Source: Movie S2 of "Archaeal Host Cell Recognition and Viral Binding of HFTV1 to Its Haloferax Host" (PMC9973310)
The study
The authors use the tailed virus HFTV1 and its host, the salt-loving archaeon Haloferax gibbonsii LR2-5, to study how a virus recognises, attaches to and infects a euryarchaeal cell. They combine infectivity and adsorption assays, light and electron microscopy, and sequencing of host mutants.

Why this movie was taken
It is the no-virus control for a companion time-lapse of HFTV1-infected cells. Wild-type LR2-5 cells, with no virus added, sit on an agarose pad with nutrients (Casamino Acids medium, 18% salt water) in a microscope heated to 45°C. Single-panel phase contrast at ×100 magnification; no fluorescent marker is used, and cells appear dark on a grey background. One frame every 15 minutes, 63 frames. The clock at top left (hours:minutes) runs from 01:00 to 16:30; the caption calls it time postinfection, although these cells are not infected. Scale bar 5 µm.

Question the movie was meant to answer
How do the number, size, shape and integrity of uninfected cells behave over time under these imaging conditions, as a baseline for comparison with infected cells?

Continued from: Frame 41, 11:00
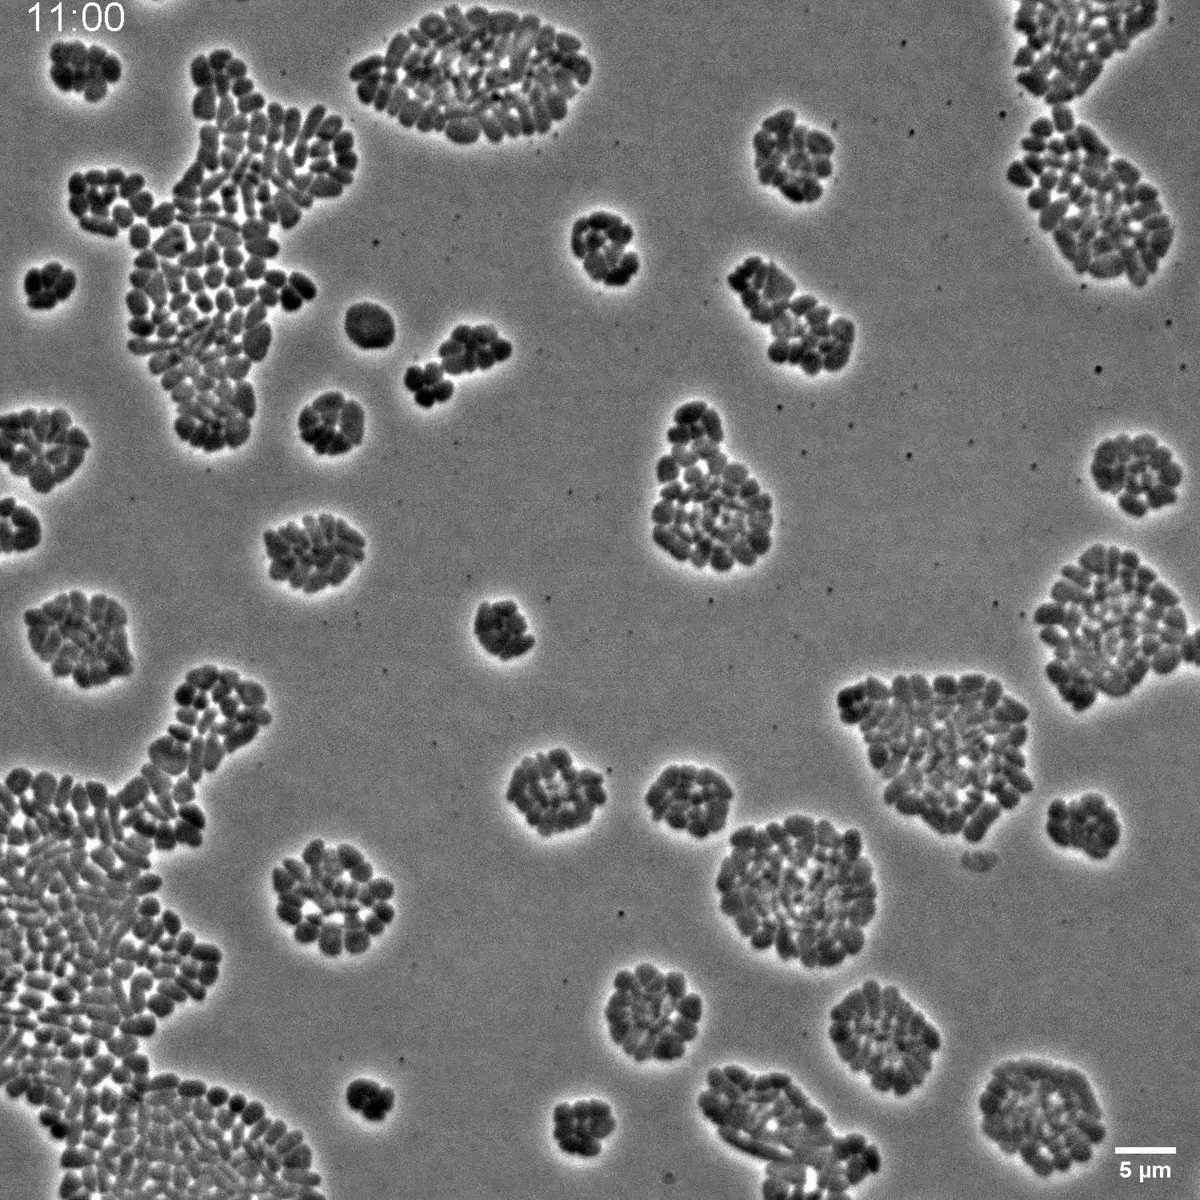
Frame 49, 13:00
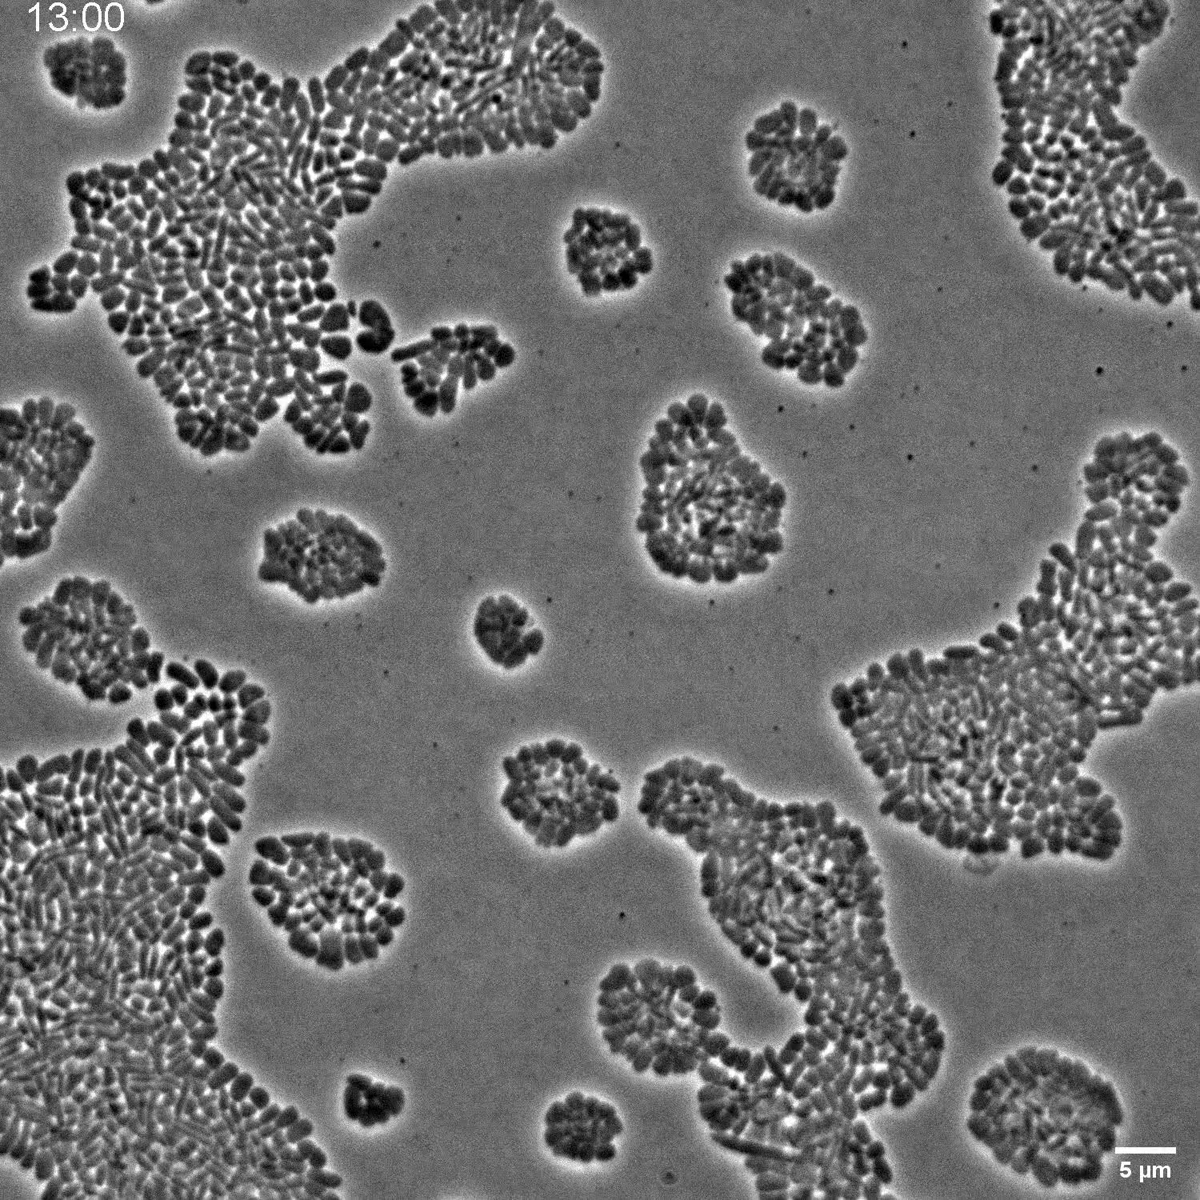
The resistant lone disc finally divides, so its block was a delay rather than a permanent failure. It reaches about 5 by 3.7 µm with a pale centre by 11:45. By 12:00 its margin has a deep notch, by 12:15 it is a horseshoe, by 12:30 it has parted into two halves, and by 12:45 one half has divided again while the other stays C-shaped beside the large upper-left sheet. This is the third disc to be cut from one side, so a one-sided furrow looks like the usual way these wide cells divide. Their division machinery can apparently constrict without a symmetric, closed ring, though only labelled FtsZ would show that.

Elsewhere the cells keep multiplying, and isolated clusters spread to roughly 1.4–1.8 times their area. Growth bridges the gaps: near the lower centre, separate clusters join one after another between 11:15 and 13:00.

Inside the sheets, more cells are narrow rods, some aligned in patches, while rim cells stay plump. Dark and bright cells now jumble at several centres, probably because crowded cells tilt or overlap into a second layer, relieving pressure that sideways spreading cannot. I see no clear new lysis, but from about 12:00 a pale, textured body above the long rod could be a flattened or a dead cell. The expanding sheet reaches the old ghost, whose near side is hidden by the rim cells and their halo.

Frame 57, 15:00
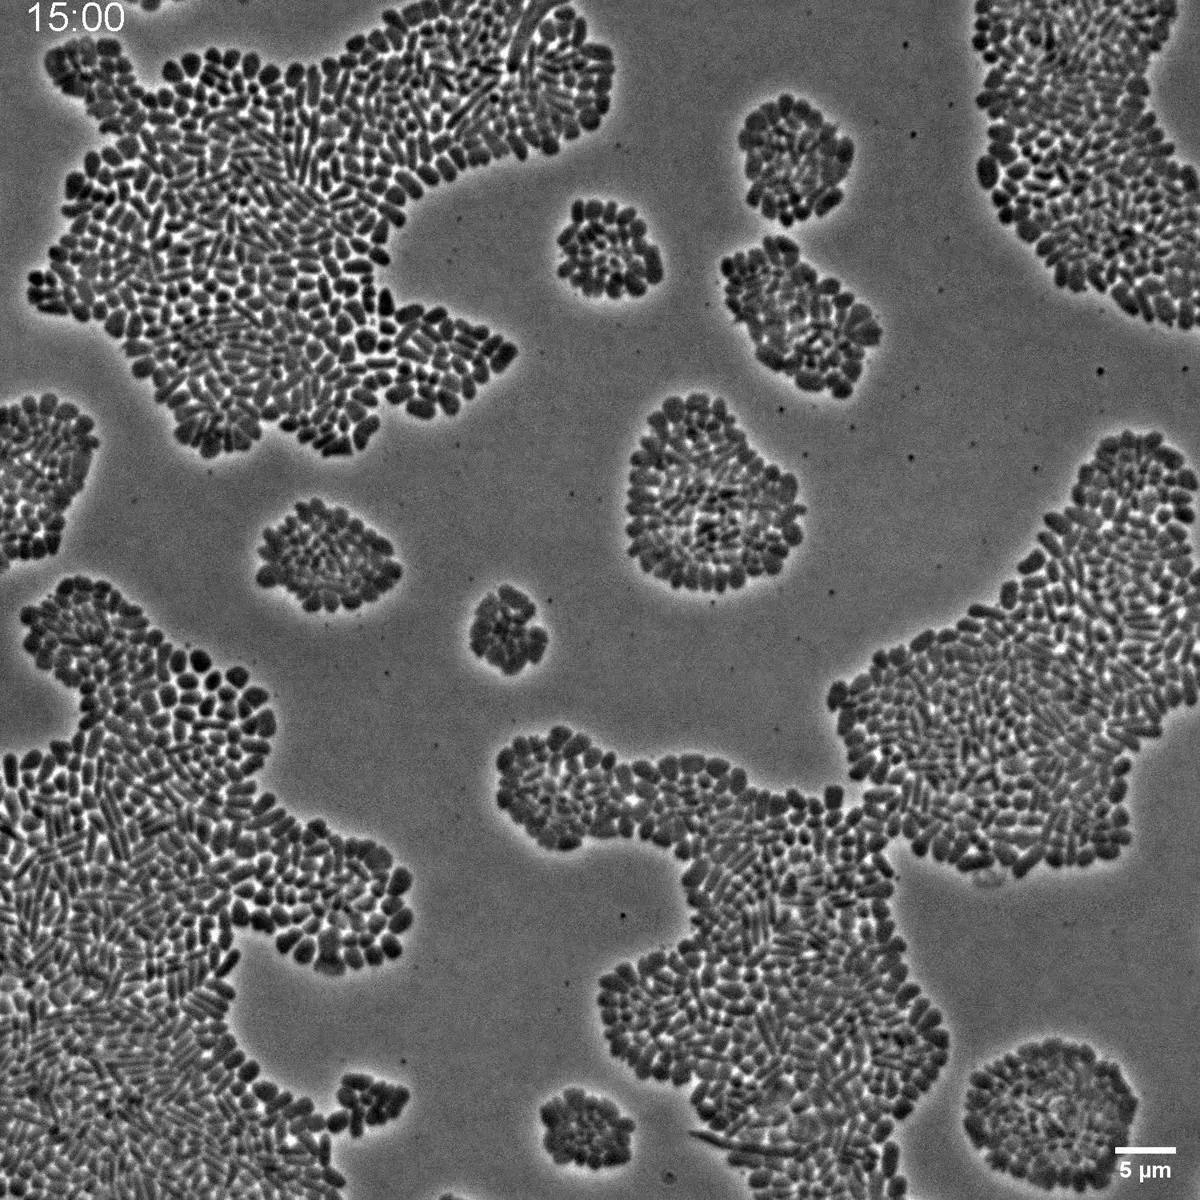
The cells keep growing and dividing, but isolated clusters now expand only about 1.3–1.4-fold, compared with about 1.6-fold in the previous two hours, so outward spread is slowing. The C-shaped cell survives its odd geometry: from 13:15 it parts into an upper cell and a smaller horseshoe, which itself divides by 14:00, and by 15:00 smaller, ordinary-looking cells line its site. Its delayed division thus ends in viable-looking offspring that help join the wedge-shaped cluster to the upper-left sheet.

The lower-central sheet fills its deep bay by 13:45, with its members briefly looser. Some of its jumbled patches also flatten, so overlap seems partly reversible, probably because crowded cells slide back into the plane when space opens. The pear-shaped cluster, still bounded all round, stays jumbled.

Long, curved cells about 7–9 µm stand out in two sheets. The one in the lower-central sheet appears to be the once-tapered rod, still undivided, and its free end now projects from the rim and narrows again to a point. Its division evidently lags behind elongation. By 15:00 the lower-central and right-hand sheets touch. I see no clear new lysis; the old ghost shifts slightly at the advancing edge.

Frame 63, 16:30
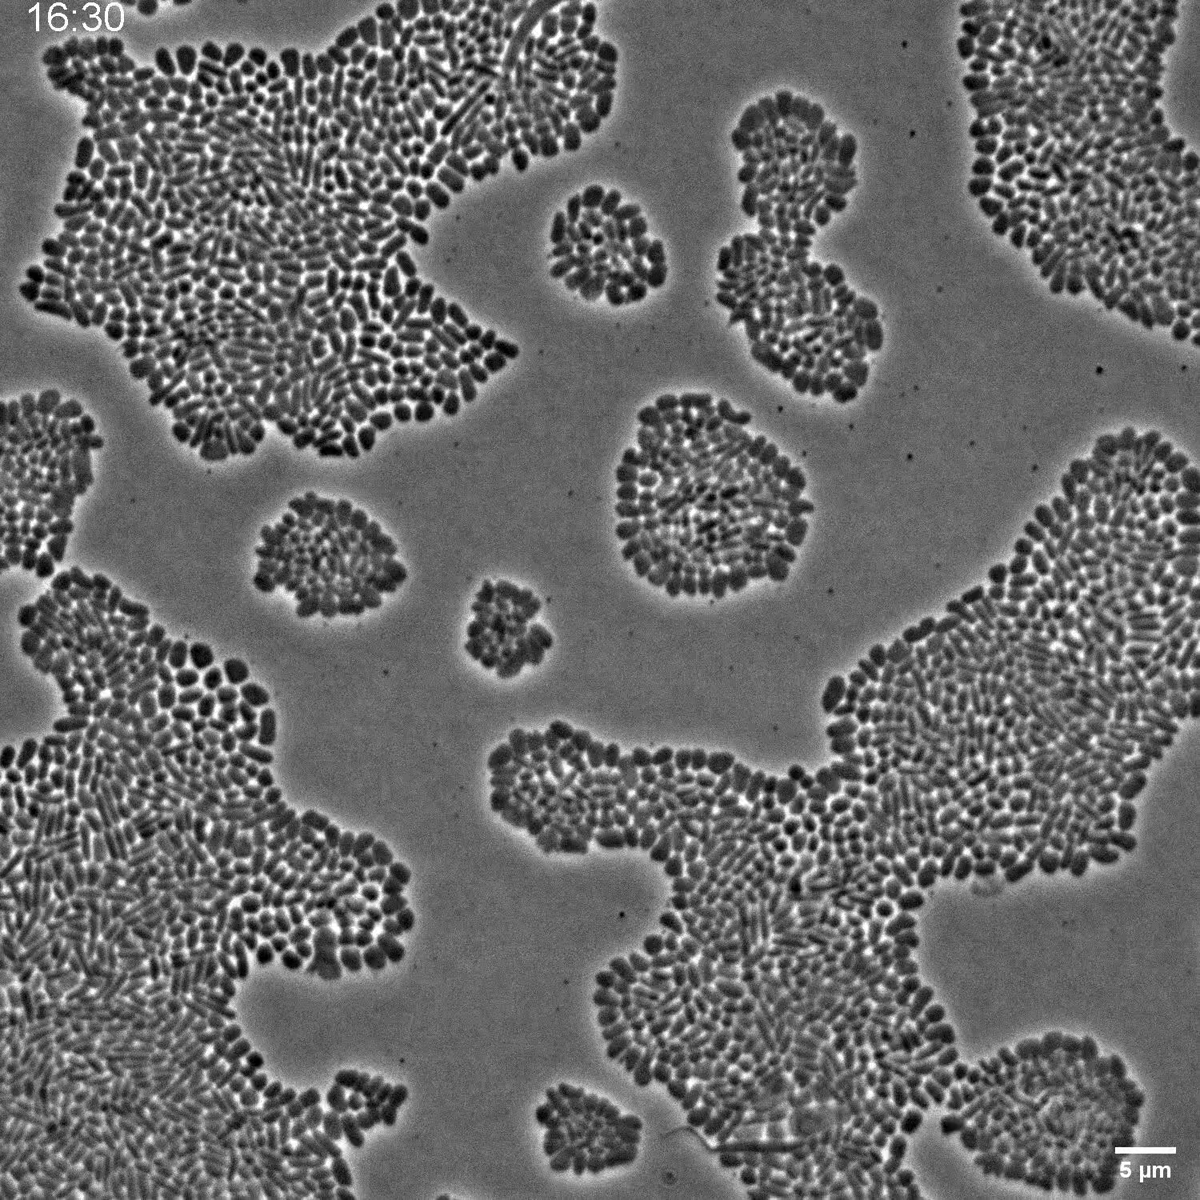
The uninfected population is still growing at the end, but slowly. Isolated clusters expand only about 1.2–1.3-fold in 90 minutes, well below the mid-movie peak, probably because of nutrient or oxygen depletion and crowding, none of which is measured here. Growth keeps closing gaps: the two upper-right clusters touch by about 15:45 and form a neck several cells wide, the lower-central and right-hand sheets turn a narrow contact into a broad bridge, and the round lower-right cluster reaches them by 16:30. The pear-shaped cluster rounds out but stays jumbled, which fits confinement by its closed rim.

The long cell in the lower-central sheet reshapes its projecting end: the dark taper thins from 15:15 and by 16:00–16:30 is a pale thread about 4 µm long, while the body inside the sheet stays dark and about 7 µm long. Cytoplasm has therefore left the end but not the cell, so this looks like the envelope being drawn into a tether, perhaps as the sheet shifts, rather than lysis. The pale patches above it were there earlier and are not its remains. The long cell in the upper-left sheet also loses a dark tip, while its body keeps its tone. The old ghost persists at the advancing edge. Without virus, then, nearly all cells stay dense and intact, and I see no clear new lysis.

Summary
*Haloferax* cells enclose dense cytoplasm in a flexible envelope, known from other work to be a membrane and S-layer. They do not grow measurably from 01:00 to 02:00 and gain only about 10% in area by 03:00, probably while adapting to the pad. By 05:00 they enlarge and constrict, and by 07:00 division in more than one direction turns chains into flat sheets. Expansion is fastest from 07:00 to 13:00, about 1.6–1.8-fold every two hours. Some cells delay: three large discs widen for hours, then are furrowed from one side and divide stepwise into several daughters, starting at about 07:30, 09:30 and 12:00.

Daughters stay in contact, so growth itself carries clusters into one another, with no visible swimming or cell fusion. As sheets fill with cells from 11:00, inner members become narrow, often aligned rods while rim cells stay plump, probably because crowding squeezes them. Expansion slows from 13:00 onward, to about 1.2-fold in the last 90 minutes, perhaps through depletion or crowding. Nearly all cells remain dense, with no clear new lysis.

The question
Uninfected cells multiply strongly after a lag. The pear-shaped cluster, about seven cells at 01:00, holds roughly 150 by 16:30, including descendants of a neighbouring cell it absorbed. Most cells start as ovoids of 1–1.5 µm; they swell by 05:00–09:00, and by 13:00–16:30 shape depends on position, plump at rims and rod-like inside. In the infected companion movie the contrast is in number: about 120–140 bodies throughout, which swell from a median of about 1.3 to 2.4 µm, mostly without dividing, and many carry small irregular dark bodies at their edge by the end. The largest uninfected disc exceeds those swollen cells, at about 5 by 3.7 µm, but then divides, so a large round cell alone does not signal infection; lasting failure to divide is the better sign.

The movie answers clearly for overall growth, shape and integrity, but only partly for numbers and death rate: drift brings cells into view early, crowding and a few pale bodies inside sheets leave losses uncertain, and this is one field without a viability marker.

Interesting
First, all three large discs are cut from one side, and at least two pass through a C or horseshoe shape before dividing further. Growth and perhaps genome replication may continue while division-site placement stalls. In *Hfx. volcanii* compressed under stiff pads, undivided cells also grow large and then septate, partly without FtsZ, but simultaneously, and *Hfx. gibbonsii* did not form such tissues there [PMC7617734]; the stepwise cleavage here fits that difference. I am confident of the delay and the furrow geometry, not of the cause; labelled FtsZ1/FtsZ2 with a DNA stain would test it.

Second, inner cells become narrow rods while rim cells stay plump. In liquid, LR2-5 goes the other way as density rises, from rods to plates [PMC7921747], so the usual density response does not explain this. Mechanical confinement, local nutrients or oxygen, or another regulated shape change could. Phase optics may exaggerate the brightness differences. Comparing pad stiffness and nutrient flow, and tracking CetZ during microfluidic confinement, would separate these explanations.

Third, the tapered cell of 01:00 appears to persist to the end as one undivided long cell. It loses its pointed tip by 05:45, lengthens to about 9 µm, and late on its projecting end thins to a pale thread while its body stays dark. A defect in division, or a regulated long form, could explain it; the thread may be envelope pulled out as the sheet moves. I am fairly sure of its identity, since it can be followed through the intervening frames, but not of the thread's origin. A membrane dye, shorter frame intervals and tracking many long cells would test it.

